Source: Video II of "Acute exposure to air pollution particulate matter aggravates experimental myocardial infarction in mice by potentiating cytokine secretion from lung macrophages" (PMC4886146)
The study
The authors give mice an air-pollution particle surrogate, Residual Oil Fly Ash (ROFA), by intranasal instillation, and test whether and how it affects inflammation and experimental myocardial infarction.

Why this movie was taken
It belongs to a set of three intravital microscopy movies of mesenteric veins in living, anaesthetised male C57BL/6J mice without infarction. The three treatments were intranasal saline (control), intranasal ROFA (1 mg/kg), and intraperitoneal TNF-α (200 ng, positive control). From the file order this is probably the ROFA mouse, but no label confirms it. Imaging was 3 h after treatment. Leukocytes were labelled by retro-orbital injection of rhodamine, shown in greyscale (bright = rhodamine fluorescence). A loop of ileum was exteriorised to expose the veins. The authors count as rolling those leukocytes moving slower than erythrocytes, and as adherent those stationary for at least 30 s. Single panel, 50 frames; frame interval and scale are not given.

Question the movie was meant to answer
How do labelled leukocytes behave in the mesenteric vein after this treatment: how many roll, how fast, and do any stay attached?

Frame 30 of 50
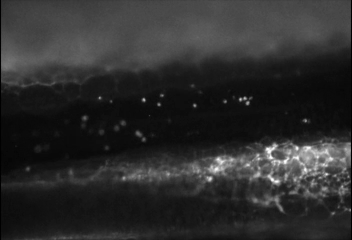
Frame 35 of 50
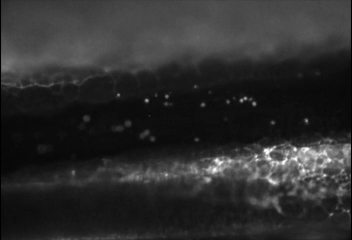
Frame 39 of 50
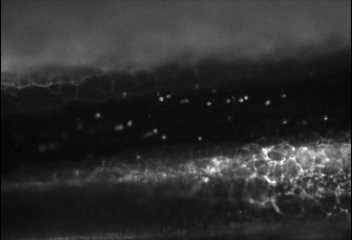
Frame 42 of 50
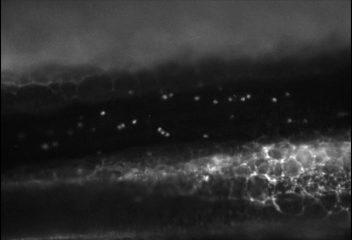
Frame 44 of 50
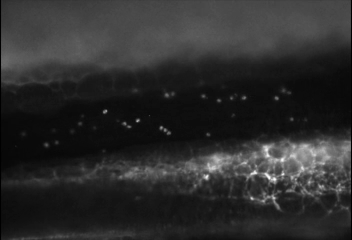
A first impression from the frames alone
Slips seem to come in bursts shared across the vein, suggesting fluctuating shear rather than independent bond failure. Seen in frames: within about four frames, half a dozen leukocytes far apart blur or leap. The cell stalled on the faint held leukocyte is released, the dim front member of the row gives way, and the leading bright row cell streaks one frame later. Cells upstream of the row, in the cluster and near the fat-side wall are also elongated. Smaller groups of streaks appear at frames 1-3 and 8, and around frames 31-33 two cells vanish upstream as two appear downstream. Between these bursts most cells creep quietly. The notes treat each slip as one cell's private loss of bonds. Established knowledge: selectin bonds rupture faster as load rises, so a brief rise in flow would preferentially release weakly held cells while strongly held neighbours stay, which also matches the frames. Inference: breathing, gut contraction or venous pressure changes may set the timing of release, and bond number may set which cell goes.

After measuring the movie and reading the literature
One brief burst of white-cell slips, cause unproven
About eleven of 22 tracked white blood cells slipped forward along a mouse gut vein within five frames, but the bunching is hardly beyond chance once three cells first tracked in that moment are left out, the other cells did not speed up, and a shared surge of blood flow is not shown.

Leukocytes in this ROFA-treated mouse creep along the mesenteric vein and now and then slip forward by several pixels. The first reader saw slips bunched at frames 36-39 and proposed a shared rise in shear. The deciding measurement, blood velocity, does not exist for this movie, so the cause is untested.

The slips are real. Single cells streak or leap while neighbours stay sharp. The leading row cell jumps 11.9 px, and mid-vein, upstream and loose-group cells move about 6-7 px.

The whole field also jerks along the flow axis about every 2.9 frames, and raw median cell motion follows it (r=0.95). Raw large steps at intervals 1, 4 and 7 shrink from 8, 10 and 6 to 2, 2 and 4 once this is removed. So the early bursts are partly tissue motion, although some streaks there are genuine. Around frame 30 several upstream tracks end with falling contrast, so the reported vanishing is at least partly defocus.

After stabilisation, 11 of 22 tracked cells still exceed 3 px in intervals 35-38, excluding one mis-link, against a null of 8.0 (p=0.019). The threshold-corrected scan gives 0.017 and the variance test 0.10. But three of these cells are first tracked inside the window. Without them the bunching is not significant at 2.5, 3 or 4 px, only at 5 px, and long tracks alone show none. Dropping them also drops real movement, and the tests have low power, so chance is the favoured reading, not a proven one.

Three results fit poorly with vein-wide shear. The ten trackable non-slippers were not faster in the window, though they were selected for not slipping. Pairs more than 120 px apart are uncorrelated. Slip rate does not follow the tissue rhythm. On the other side, pairs up to 120 px apart show slight positive correlation (about 0.06), slip rate is autocorrelated (0.51), and firmly held cells could hide a brief rise.

In other movies the pile-up of distinct slippers recurs in 0 of 2 tested. The TNF vein does have above-chance per-interval variance, and the second ROFA movie could not be stabilised. The other three have too few cells.

Single-cell microjumps after tether breakage (PMC4928115) and stop-and-go rolling in inflamed human tissue (PMC10587353) are known. The source paper's Figs 2 and 6 give counts and averaged velocities, not slip timing. Only shared timing would be new, and it is not established. The practical lesson is that unstabilised tissue motion produced false synchrony in this movie.

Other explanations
1. Shared brief rise in wall shear releasing weakly held cells (first reader), about 15%. The deciding test, measured blood velocity during the burst, cannot be run on this movie. For: 11 of 22 cells at x=46-320 slip in four intervals, p=0.019; firmly held cells staying put is also what it predicts. Against: depends on three newly tracked cells, non-slippers not faster, far pairs uncorrelated, no link to tissue jerk, one burst only.
2. Local cell-cell effects (contacts, shielding, leaving a cluster), about 10%. For: rho 0.12 +/- 0.06 in 23 pairs below 20 px. Against: isolated cells slip too. Contact was not tested.
3. Tracking or imaging artefact making the whole burst, about 5%. For: one of 12 slippers is a mis-link. Against: leaps and streaks visible by eye.

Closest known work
PMC4928115 (passages opened), nearest: neutrophils on P-selectin in a flow chamber jump forward when a tether breaks (n=22), several breaks within about 0.5 s giving a very large jump. Same: single-cell jumps. Differs: in vitro; no synchrony across cells in the passages read.
PMC10587353 (passages opened): stop-and-go displacement of slow rollers in inflamed human oral tissue. Differs: no test of synchrony in the passages read.
PMC3543396 (abstract in search only): cardiac and respiratory movement as an intravital imaging problem; two-photon, other tissues.
What would be new is only the shared timing of slips, and that is not established. Eight searches found no paper testing it, which is limited evidence.

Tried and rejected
Raw clustering: strong, but follows tissue jerk. Link between slip rate and tissue motion: none. Repeated frames: none, no near-zero difference pair. Focus: metric 5 near frame 19, 17-20 at frames 35-40, so the burst is not at a focus jump, but fewer cells are detected mid-movie and upstream cells defocus around frames 29-33. Bunching as a robust effect: fails when newly tracked cells are dropped. Upstream vanishing paired with downstream appearance at 31-33: not supported. Not possible here: blood velocity, ECG or respiration.

